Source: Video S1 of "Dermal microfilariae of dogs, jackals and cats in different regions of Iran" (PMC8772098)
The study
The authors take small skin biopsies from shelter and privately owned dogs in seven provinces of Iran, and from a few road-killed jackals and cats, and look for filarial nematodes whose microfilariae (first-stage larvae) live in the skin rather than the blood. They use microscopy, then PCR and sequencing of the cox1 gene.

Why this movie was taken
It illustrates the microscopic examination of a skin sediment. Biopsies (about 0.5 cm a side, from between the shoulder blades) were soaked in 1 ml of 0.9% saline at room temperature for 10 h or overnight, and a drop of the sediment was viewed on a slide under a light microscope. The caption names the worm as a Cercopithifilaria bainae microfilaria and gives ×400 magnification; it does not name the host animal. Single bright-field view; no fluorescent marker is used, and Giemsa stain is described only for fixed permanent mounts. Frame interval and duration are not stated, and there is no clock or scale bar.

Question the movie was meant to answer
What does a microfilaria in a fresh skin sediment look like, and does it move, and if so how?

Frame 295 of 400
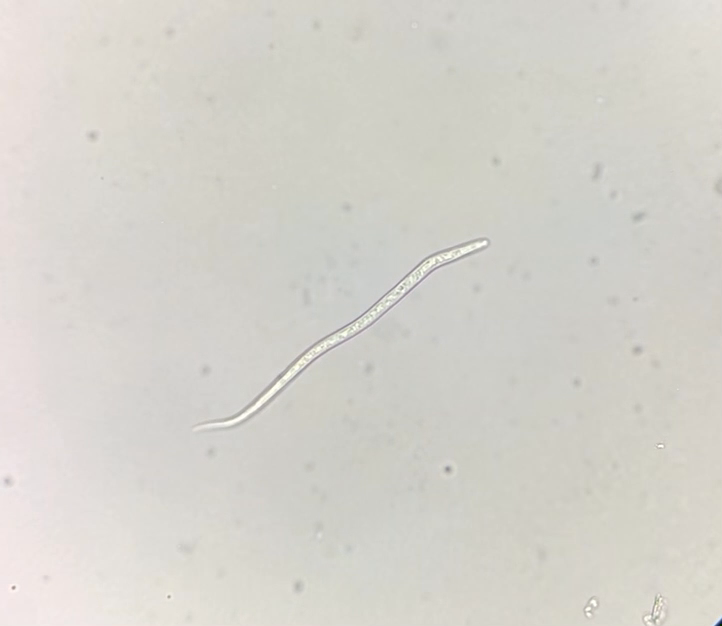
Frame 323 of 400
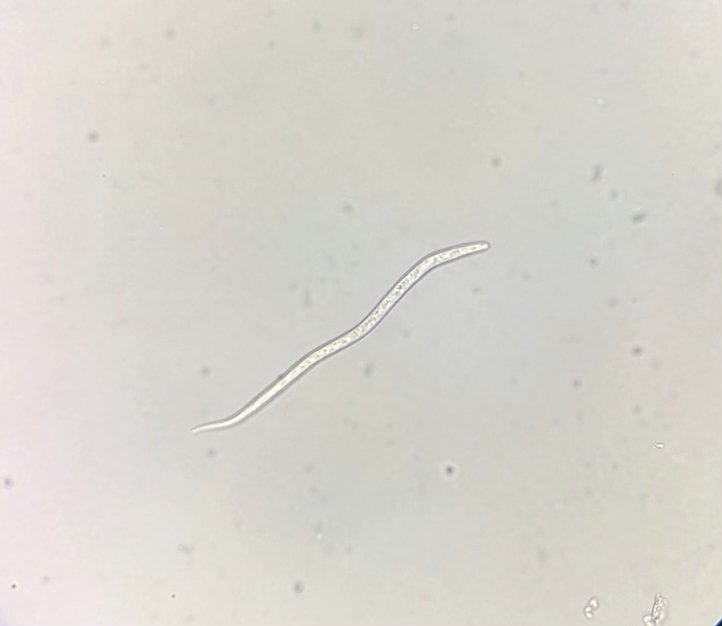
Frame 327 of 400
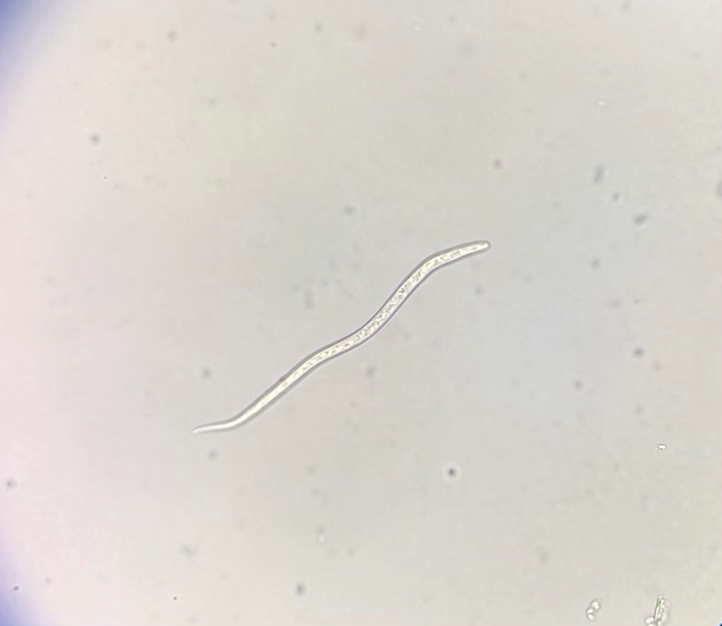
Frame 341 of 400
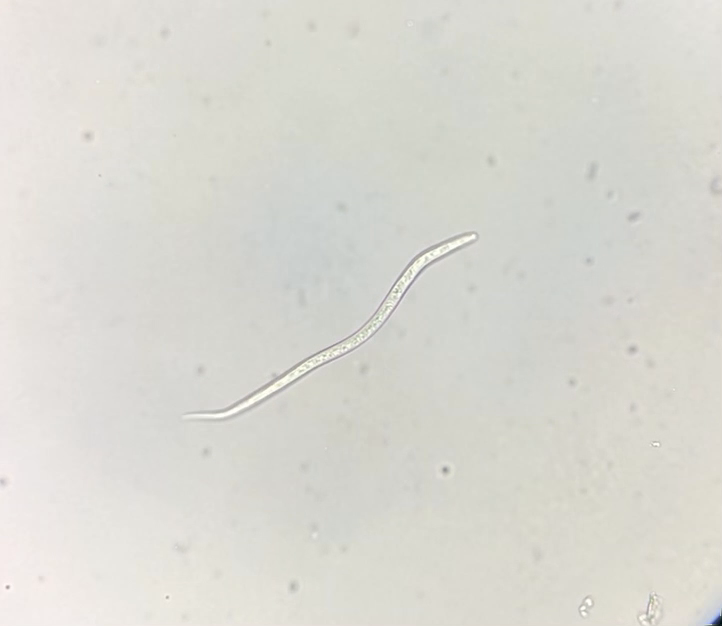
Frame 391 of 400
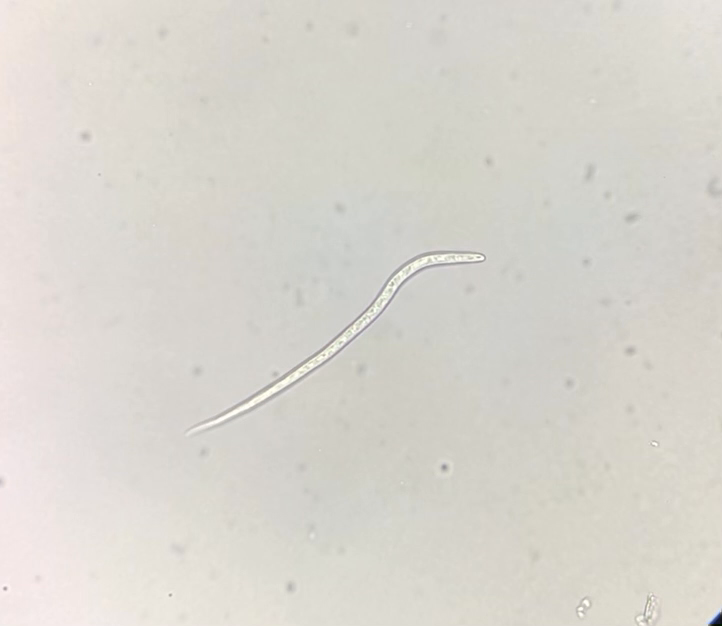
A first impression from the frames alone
Fast steps in the last quarter of the movie recur at a roughly even spacing of about 13 to 18 frames. The notes date fast steps to about frames 287, 303, 316, 330, 348, 363, 379 and 397. The gaps are 16, 13, 14, 18, 15, 16 and 18 frames, although the steps occur in different body regions and directions. Releases at 217 and 233 and a fast tail move near 248 have similar gaps (16 and 15), and 184 to 217 is about twice that. An extra step at 338-340 breaks the pattern, as do smaller steps at 196 and 205, so the regularity could come from choosing events. If real, a shared rhythmic drive may trigger whichever region is loaded, nested inside the much slower swing from arch (strongest near 145) to reverse curve (strongest near 358). Independent stick-slip at separate sites would not obviously share an interval. The main rival is video encoding: a periodic image refresh or frame-rate conversion could release withheld motion at near-regular times. The uneven gaps argue weakly against a strict refresh. With no frame rate, the interval cannot be converted to seconds.

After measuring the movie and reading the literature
Worm larva snaps between shapes, rhythm unproven
A live dog skin-worm larva bends slowly and also makes sudden shape changes within about one video frame; seven of the largest late ones are fairly evenly spaced, but many others fall between them and the evenness does not clearly recur earlier, so an internal rhythm is not shown.

Two tests a rhythm needs came out against it or could not be run. Earlier segments do not repeat the spacing significantly (180-286: p=0.12 and 0.066), and there is no second movie, frame rate or temperature change.

The larva slowly bends from an arch (near frame 145) to a reverse curve (near 358) and back. Registered to debris and tracked along its midline, it also makes sudden steps. All eight dates given by the reader match an image-difference peak. The larger steps move the midline about 2-6 px in one frame against 0.3-0.5 between steps, while debris does not jump. Encoding is a poor explanation: no frame is duplicated, 22 steps show no clear phase for any tested period, and several steps reverse a smooth ramp. Container keyframes could not be read.

The regularity is only partly there. The eight dates are 8 of 22 peaks in that stretch, and five omitted peaks are larger than the listed 287. The seven largest (303, 316, 330, 348, 364, 379, 398) are rather even, CV 0.15; allowing for choice of cut and window, p is about 0.02 on two measures but 0.52 on the third. A lower cut gives gaps from 3 to 19 frames, no more even than random (p=0.19). Autocorrelation gives p=0.13. This is a hint in one animal, not a shared drive.

I also tested a mechanical alternative, slow loading and sudden release. At one rear-trunk site it is visible: curvature ramps and collapses at 148, 184, 217 and 233. As a general rule it fails: 11 of 18 steps oppose the preceding ramp, against 53% of non-step frames. Steps do not carry late posture change beyond chance (p=0.11, 0.17), though they do in 145-357 (p=0.033) and 1-145 (p=0.014). Friction, adhesion, stiffness and muscle are all untested causes. Irregular twitching remains a strong rival.

The paper uses the video for morphology only; Fig. 3 is a fixed larva and the graphical abstract a still icon. The nearest opened paper, the species redescription, reports 'slow caudal movements'; a Brugia tracking study calls bending chaotic. I found no report of single-frame steps in this species, in a limited open-literature search. Timed recordings of several larvae, at two temperatures and both on glass and suspended, would decide.

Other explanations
(1) Shared rhythmic neural or muscle drive, about 12%. For: seven late steps, CV 0.15, any-window p about 0.02 on 2 of 3 measures. Against: third measure p=0.52, autocorrelation p=0.13, no significant earlier repeat, 15 other peaks in the same stretch. The decisive tests (timed video, several larvae, two temperatures) cannot be run.
(2) Irregular active twitches by the larva, with even spacing due to chance and selection and no mechanical restraint, about 33%. For: failure of the general load-release test; 18% of random 18-step trains hold a chain of 13-18-frame gaps spanning at least 105 frames. Against: this falls to 3.5% for 15 steps and 0.4% for 12, and 4 rear releases look mechanical.
(3) Encoding, dropped frames or refresh, about 3%. Against: a check phase and debris results; no duplicates; at 184, 217, 233 the step reverses a smooth ramp, which withheld motion cannot do. That reversal argument does not cover the 7 same-direction steps. Frame 184 is clearly doubled with sharp debris; among 16 other step frames viewed only a few such as 330 look faintly so. Frame blending could also give doubling. Container keyframes could not be read from PNGs.
(4) Stage touch or fluid flow, about 2%. Against: debris stays registered and body regions move in opposite directions.

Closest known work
Nearest: PMC3655055 (opened by passages), redescription of C. bainae: 'Live microfilariae presented slow caudal movements'. Same species and slow movement; no sudden steps, timing or tracking.
PMC11161659 (opened by passages): midline tracking of Brugia malayi microfilariae; bending frequency 'appears chaotic', movements 'often irregular and chaotic'. Same kind of measurement and it agrees with irregular movement; different genus, and no single-frame steps or load and release in the passages read.
PMC3259067, PMC7183667, PMC10601261, PMC4051959 (opened by keyword): Cercopithifilaria surveys and review, no movement description found.
Left as new: the single-frame steps and rear-trunk releases in one C. bainae larva, measured against debris. The even spacing is not established.

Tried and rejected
General load-and-release: 11 of 18 opposing the ramp against 53% baseline, so not supported. Late posture change carried by steps: p=0.11 and 0.17 against circular shifts; my first summary of this had no null and is withdrawn. Strict periodicity of rear releases: R 0.95 at 17.0 frames but p=0.41, four events. Rayleigh test on all steps in 180-400 and 1-400: p at least 0.07 at every cut; in 280-400 only the five-event cut reached 0.033. Held-out spacing: not significant. Codec release: phase, debris and duplicate checks negative. Tracker glitches at 248, 339, 352, 360 and 363 shorten the body, hence the tracker-free measure. First registration failed on a library argument and was rerun. Steps near frame 398 are too close to the end for the drift-corrected and curvature measures.

